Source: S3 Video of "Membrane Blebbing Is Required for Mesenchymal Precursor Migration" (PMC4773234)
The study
The authors isolate mesenchymal precursors from explants of adult C57BL6 mouse heart, adipose tissue and skeletal muscle, and ask how these cells move in vitro. They are interested in two kinds of membrane protrusion: lamellipodia (flat sheets) and blebs (rounded bulges of the plasma membrane driven by actomyosin contraction).

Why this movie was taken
It is part of the basic live description of untreated cells from the different tissues. It shows skeletal muscle precursors 24 h after seeding on uncoated plastic, with no drug added. Single grey-level panel, transmitted-light (phase contrast) imaging, 40x, with no fluorescent marker; the black side bars are padding. Images were taken every 5 s and shown with a one-second gap, so many file frames are repeats (about 142 distinct images). No clock or scale bar is visible in the frames supplied; total real duration is not stated.

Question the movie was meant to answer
What protrusions do muscle precursors make at this stage, where on the cell are they, and how do they and the cell's shape behave over time?

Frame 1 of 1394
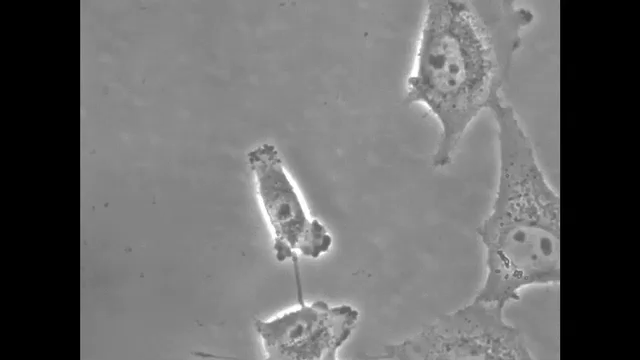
These are mesenchymal precursors from mouse skeletal muscle, a day after seeding on bare plastic, where they must build their own adhesions from adsorbed and secreted matrix. Such cells can push their edge out in two ways: actin polymerisation drives a flat lamellipodium, while myosin II contraction raises internal pressure until membrane detaches from the cortex and swells as a bleb, which a new actomyosin cortex normally pulls back within about a minute or two. Imaging every 5 s should resolve that cycle and show where each protrusion forms.

Two states already coexist. The small central cell is elongated and still thick, with steep, halo-lined flanks that are smooth and probably under tension, while clusters of dark, rounded, bleb-like protrusions crowd its two ends. Its neighbour below carries similar knobs along one margin. The larger cells nearby are well spread and thin, with nuclei and nucleoli clearly visible and concave edges strung between attachment points; they bear only a few knobs.

A thin, straight strand joins the two small cells. It could be a leftover division bridge, a retraction fibre or a membrane tether. One frame cannot show whether the knobs are expanding or retracting, or which end, if either, leads.

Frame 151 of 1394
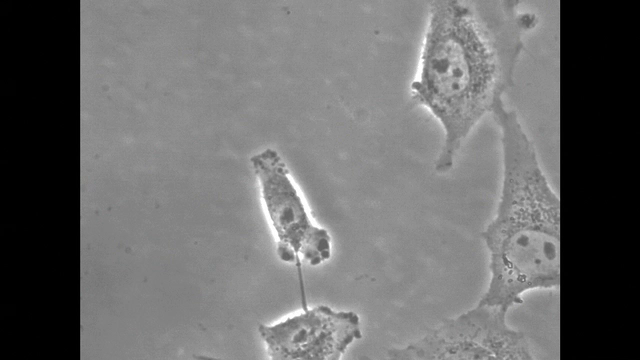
The small cell is blebbing continuously at its two ends without moving. This interval holds six new images, about 30 s. In that time, the large dark bleb on the outer side of its broad lobe persists, while a small round bleb buds at its lower corner within about 20 s and other knobs swell along the lower margin. On the other side of the strand, a lumpy cluster becomes one rounder bulge. This turnover supports reading the knobs as blebs, probably driven by cortical contraction and regrowth, although few individual cycles can finish in so short a time.

The flanks stay smooth, so blebbing remains polar. The cortex there may be better anchored to the membrane or held under tension between end adhesions. Body length barely changes, and the cell keeps its place relative to debris on the plastic, so the displacement shared by the whole field is stage drift.

The strand persists, straight and therefore probably taut. The neighbour's bulge beside it flattens while dark knobs persist along its margin. The spread cells keep their outlines, apart from a rounder knob at one corner of the upper cell.

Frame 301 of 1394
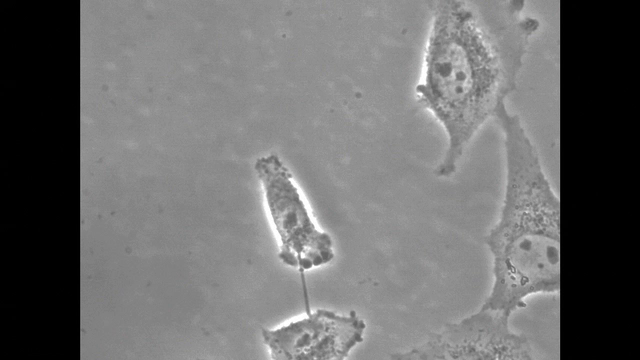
Bleb activity at the small cell's broad end is shifting along the margin without pushing the cell forward. The large bleb at the lobe's outer side loses its prominence within about 10-15 s. Over the same period a new bleb appears beside the base of the strand, reaches nearly full size within about 5-10 s, and is still there at the end of these 30 s or so, in a row of rounded blebs that partly fills the notch between the two lobes. Across the strand, the single round bulge turns lumpy and flattens. Expansion and retraction can therefore be followed here for some blebs, though not every full cycle.

This fits local cortical weakening and repair: a recovering cortex probably pulls one bleb back while pressure escapes at a neighbouring weak spot. The swelling is at the fast end of the 10-30 s expansion usual for blebs (PMC4632591). Contractility itself is not visible.

The opposite end keeps only small knobs, the flanks stay smooth, and the taut strand barely changes length. The neighbour pushes out a round knob at its blebbing corner, while the spread cells keep their shape and show no clear lamellipodial advance.

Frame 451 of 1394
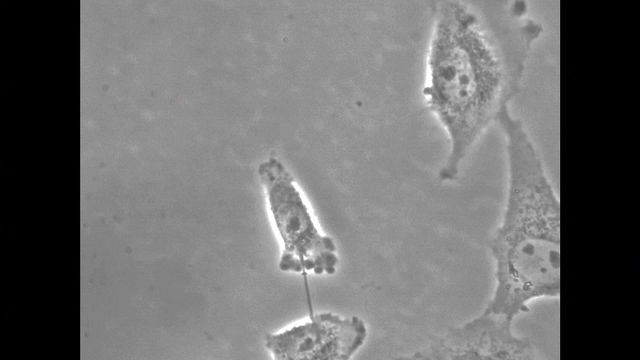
The small cell keeps renewing blebs at its broad end, still without advancing. The bleb beside the strand's base shrinks gradually over about 30 s. In the last 5-10 s, small round blebs bud from the lower margin farther out, while the outer bleb near the flank persists. Across the strand, the lumpy lobe re-forms into rounder bulges. The lobe is therefore a patchwork of asynchronous blebs, probably because the cortex tears and repairs locally while contractile pressure stays high. New blebs replace old ones, so they add no net forward extension.

At the opposite end, the dark knobs thin into a looser, paler cluster with little outward growth, a change that slight defocus exaggerates; the smooth flanks still separate the two blebbing poles.

The strand stays straight, and a small bead on it keeps its distance from the neighbour. A midbody remnant would fit a division bridge, but a membrane swelling is equally possible. The neighbour's corner knobs merge into a smoother dark rim.

The upper spread cell begins to give up an attached corner: the knobbed corner is drawn toward the cell body and its pointed base shortens, while the nucleus shifts slightly the same way. Local loss of adhesion under tension would explain this.

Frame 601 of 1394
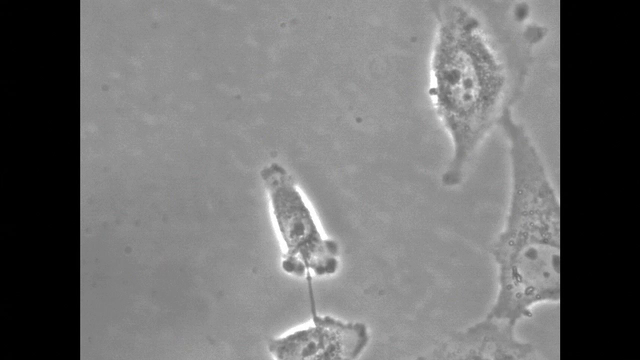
Blebbing at the small cell's broad end is coarsening and drawing back around the strand, so over these 30 s or so retraction outweighs new growth there. The blebs beside the strand's base shrink, most clearly in the second half, reopening the halo-filled notch they had partly filled. The small blebs budding earlier along the lower margin are replaced by a few broader bulges, while the bleb near the flank persists and stands out as a rounder, smoother knob. A recovering cortex probably pulls membrane in near the strand while weaker cortex farther out stays inflated. The long-lived outer bleb could be slow to retract or repeatedly refilled.

The strand appears to run past its bead into a dark band in the cell body, as a division bridge or an anchored tether might. Its length and bead position stay nearly the same, so the retraction does not noticeably pull the cells together.

The opposite end and smooth flanks barely change. The neighbour's margin sags slightly between strand and corner. The upper spread cell's corner continues to be drawn in, leaving a round knob on an increasingly smooth flank; the spread cells show no lamellipodial advance.

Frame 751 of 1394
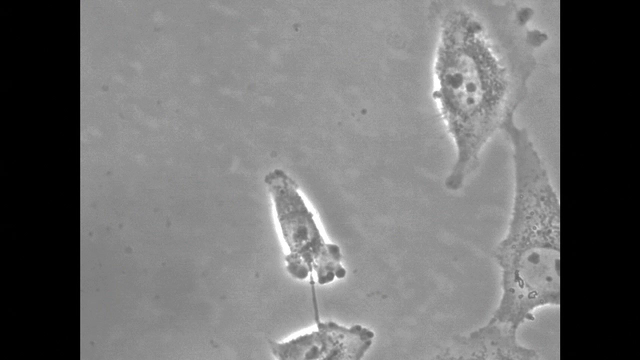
The small cell's broad end has switched back from net retraction to bleb growth, again without moving the body. About halfway through these 30 s or so, blebs on the larger lobe push outward beside the strand. In the last 5-10 s, a small, nearly spherical bleb stands out at that lobe's outer corner, next to a row of round ones. Across the strand, two blebs give way to a broader bulge that extends toward it. The retraction noted earlier was therefore a passing phase, probably because pressure now escapes through freshly weakened cortex. The long-lived bleb near the flank becomes lower and more angular, as if its cortex were stiffening.

At the neighbour's corner, the smooth dark rim breaks up into discrete round knobs, so blebbing probably resumes there too, although sharper focus late in the interval exaggerates this granularity.

Strand length, bead position and the smooth flanks hold steady. Fine fibres beside the upper spread cell are probably retraction fibres newly in focus, and they lie where its corner was drawn in; its outline does not advance.

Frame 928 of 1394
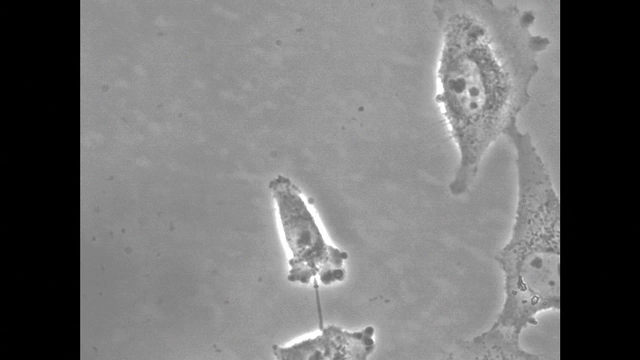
The small cell's flanks still resist blebbing, while its broad end mixes lasting and newly formed blebs. A small round body beside one flank appears within about 10 s, but it shifts along the edge between images, brightens and darkens as it passes through the halo, and never joins the cell outline. It is therefore probably a loose particle rather than a bleb.

At the broad end, the spherical corner bleb and its neighbours barely change for about 25-30 s, a pause well within the usual bleb cycle. Across the strand, the broad bulge becomes lumpy early on. In the last 5-10 s, small round knobs stud that lobe, and another protrudes where the angular bleb had been near the flank, going from absent to distinct in one 5 s step. This is consistent with renewed local rupture, although sharper focus exaggerates the change.

The neighbour's corner also ends with distinct stacked blebs. Strand length and the spread cells' outlines hold. The narrow end creeps toward the broad end by about 2% of body length over these 35 s or so, so blebbing still produces no advance.

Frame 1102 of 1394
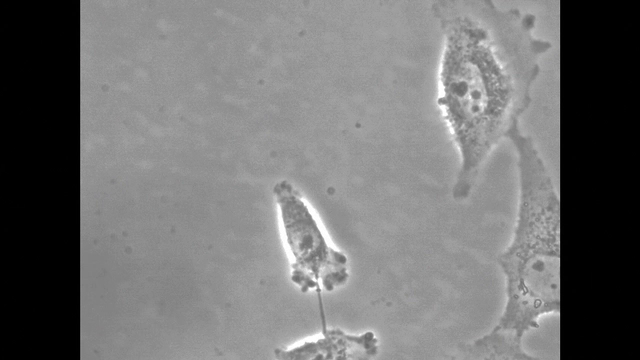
The small cell keeps blebbing only at its ends. The round body beside the flank leaves the edge within about 10 s and moves away through the medium, which confirms that it was a passing particle and that the flank stays smooth and bleb-resistant.

At the broad end, the spherical corner bleb gradually loses its distinct outline and, by the end of these 35 s or so, has given way to smaller lumps. It therefore lasted about a minute before being remodelled, probably by reassembly of its cortex; that is an ordinary lifetime for a bleb, since retraction typically takes 1-2 min (PMC4632591). Meanwhile the bleb near the flank swells into a broader, rounder one. Across the strand, a bleb fills in beside the strand's base early on, and late in the interval small round blebs project on both sides of it.

The narrow end, quiet for some time, again carries discrete round knobs, so both poles are active. It also continues to creep inward, by about 3% of body length, so some tension is probably being released there. Bead position, strand length and the spread cells' outlines hold, with no net advance.

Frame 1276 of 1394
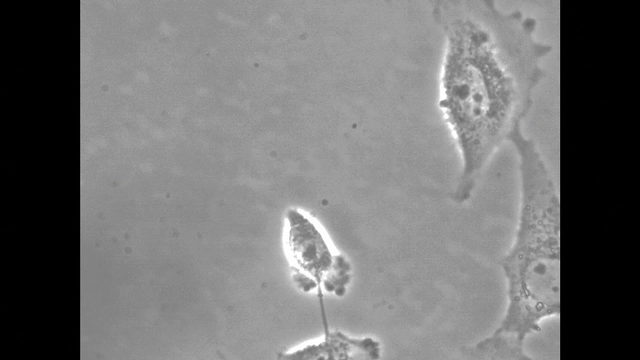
The small cell now shortens markedly: its narrow end lets go and is drawn toward the broad end. For the first 10 s or so the tip creeps inward with its knobs. Over the next 10 s these compact into a smooth point, which then jerks in by about an eighth of body length between two images 5 s apart and slows again, leaving the body roughly a fifth shorter after 35 s. So abrupt a recoil suggests that adhesion gave way under long-standing contractile tension, though a local rise in contraction could also have peeled it off.

The shortened body is rounder and probably thicker: its bright halo now wraps the tip and separates the body from the flatter blebbing lobe. On the other lobe, blebs become more distinct and one round bleb bulges farther out at the lower corner, possibly because contraction forces cytoplasm that way.

The nucleus is carried toward the broad end too, by about a quarter of the tip's displacement, while the bead shifts only slightly and the broad margin does not advance. This is retraction of one pole that drags the cell body along, not yet migration. The foot of the upper spread cell's process fans out slightly; otherwise the spread cells make no clear advance.

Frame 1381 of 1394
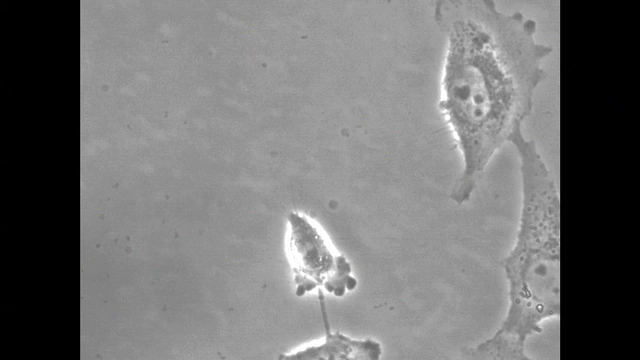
The small cell's narrow pole has nearly stopped retracting, and over these 20 s or so its shape change gives way to bleb growth at the broad end. The body shortens by only a few per cent more, the nucleus still drifting slightly toward the broad end, and a few fine hairs now project from the smooth tip. These are probably retraction fibres still tied to the plastic, made visible by a focus shift; if so, the pole has not let go completely, and the remaining anchors may be resisting further pull.

On the larger lobe, a new bleb starts as a small bump at the outer corner, rounds up within about 5-10 s and is still prominent at the end. Across the strand, a lumpy margin resolves early into a distinct round bleb that persists. Pressure from the shortened, probably more contracted body could drive both, but local cortical weakening alone could also explain them.

The strand holds, its bead close to where it was. The foot of the upper spread cell's process ends broader and more angular, a slight flat spread that focus could exaggerate, and the spread cells make no other advance. The small cell has blebbed and contracted without net forward extension, but this view is too short to show whether it migrates.

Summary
The small muscle precursor behaves as a contractile body with yielding ends. Myosin-driven pressure probably detaches membrane from the cortex locally, and a rebuilt cortex then draws it back. The file holds 56 distinct images; at 5 s each, the movie covers about 4.6 min.

For almost 4 min the cell kept its shape, shortening by only about 5%, and blebbed at both ends. Blebs at the broad end were asynchronous: they filled the notch beside the strand by about 45-60 s, drew back by 2 min and grew again by 2.5 min. New blebs could round up in 5-10 s, and one followed from birth to remodelling lasted about a minute. These times fit the known cycle of 10-30 s expansion and 1-2 min retraction, including about 1 min for a muscle stem cell bleb (PMC4632591). The narrow end was quieter and the flanks stayed smooth.

At about 4 min the narrow pole, which had been creeping inward, jerked in by about an eighth of body length within 5 s. The nucleus was carried the same way, leaving the body about a quarter shorter by the end and probably thicker. Blebbing then continued at the broad end. The strand to its neighbour held, shortening by roughly a tenth overall.

The spread cells mostly kept their shape. However, the upper cell's attached corner was drawn in between about 1 and 2.5 min, becoming a knob on a smoother flank, and the foot of its process broadened slightly late on.

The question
The movie answers partly. Blebs are the main protrusion of the two small cells. In the central cell they sit at the poles, mostly the broad end (frames 1, 301, 751, 1102), and in its neighbour along the margin and corner. They turn over without advancing the cell, whose elongated shape is nearly stable until the narrow pole retracts (1102 to 1381).

No clear lamellipodial advance was seen, beyond the slight fanning of one spread cell's foot. The flat, pale lobes beneath the broad-end blebs might be residual lamellae, which phase contrast cannot settle. Essentially one blebbing cell is followed closely for under 5 min, so the movie cannot establish how typical this is, or show myosin's role directly. Nor can it exclude migration: in the companion 2 h movie, blebbing muscle precursors visibly change position over tens of minutes, and other work finds that myoblast migration depends on blebbing (PMC8523994).

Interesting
1. The strand joins two blebbing cells and carries a bead close to the central cell. They may be daughters still linked after division, with blebbing reflecting incomplete respreading. Confidence is low: in the 2 h companion movie, muscle precursors already joined by a neck move apart and draw it into a similar strand that lasts over an hour, without a division being seen, so a tether drawn from cell contact would look the same. Test: record from mitosis, then stain tubulin and midbody proteins such as CEP55.

2. Blebs avoid the flanks, where the one apparent exception was a passing particle. Flank cortex may be better anchored to membrane or held under tension. The pattern is clear in this cell; the cause is a guess. Test: image F-actin, myosin II and phospho-ERM proteins, then locally perturb ezrin or cut the cortex by laser.

3. The narrow pole was drawn in abruptly after slow creep, leaving fine hairs, and blebs then grew at the other end. Adhesion failure may have let contraction push cytoplasm across. In other blebbing cells, volume is conserved and bleb growth at the front goes with retraction at the back (PMC9337749). The retraction is certain; the coupling is tentative, because those blebs were already cycling. Test: combine paxillin imaging with traction microscopy, and release one end by laser with or without blebbistatin.

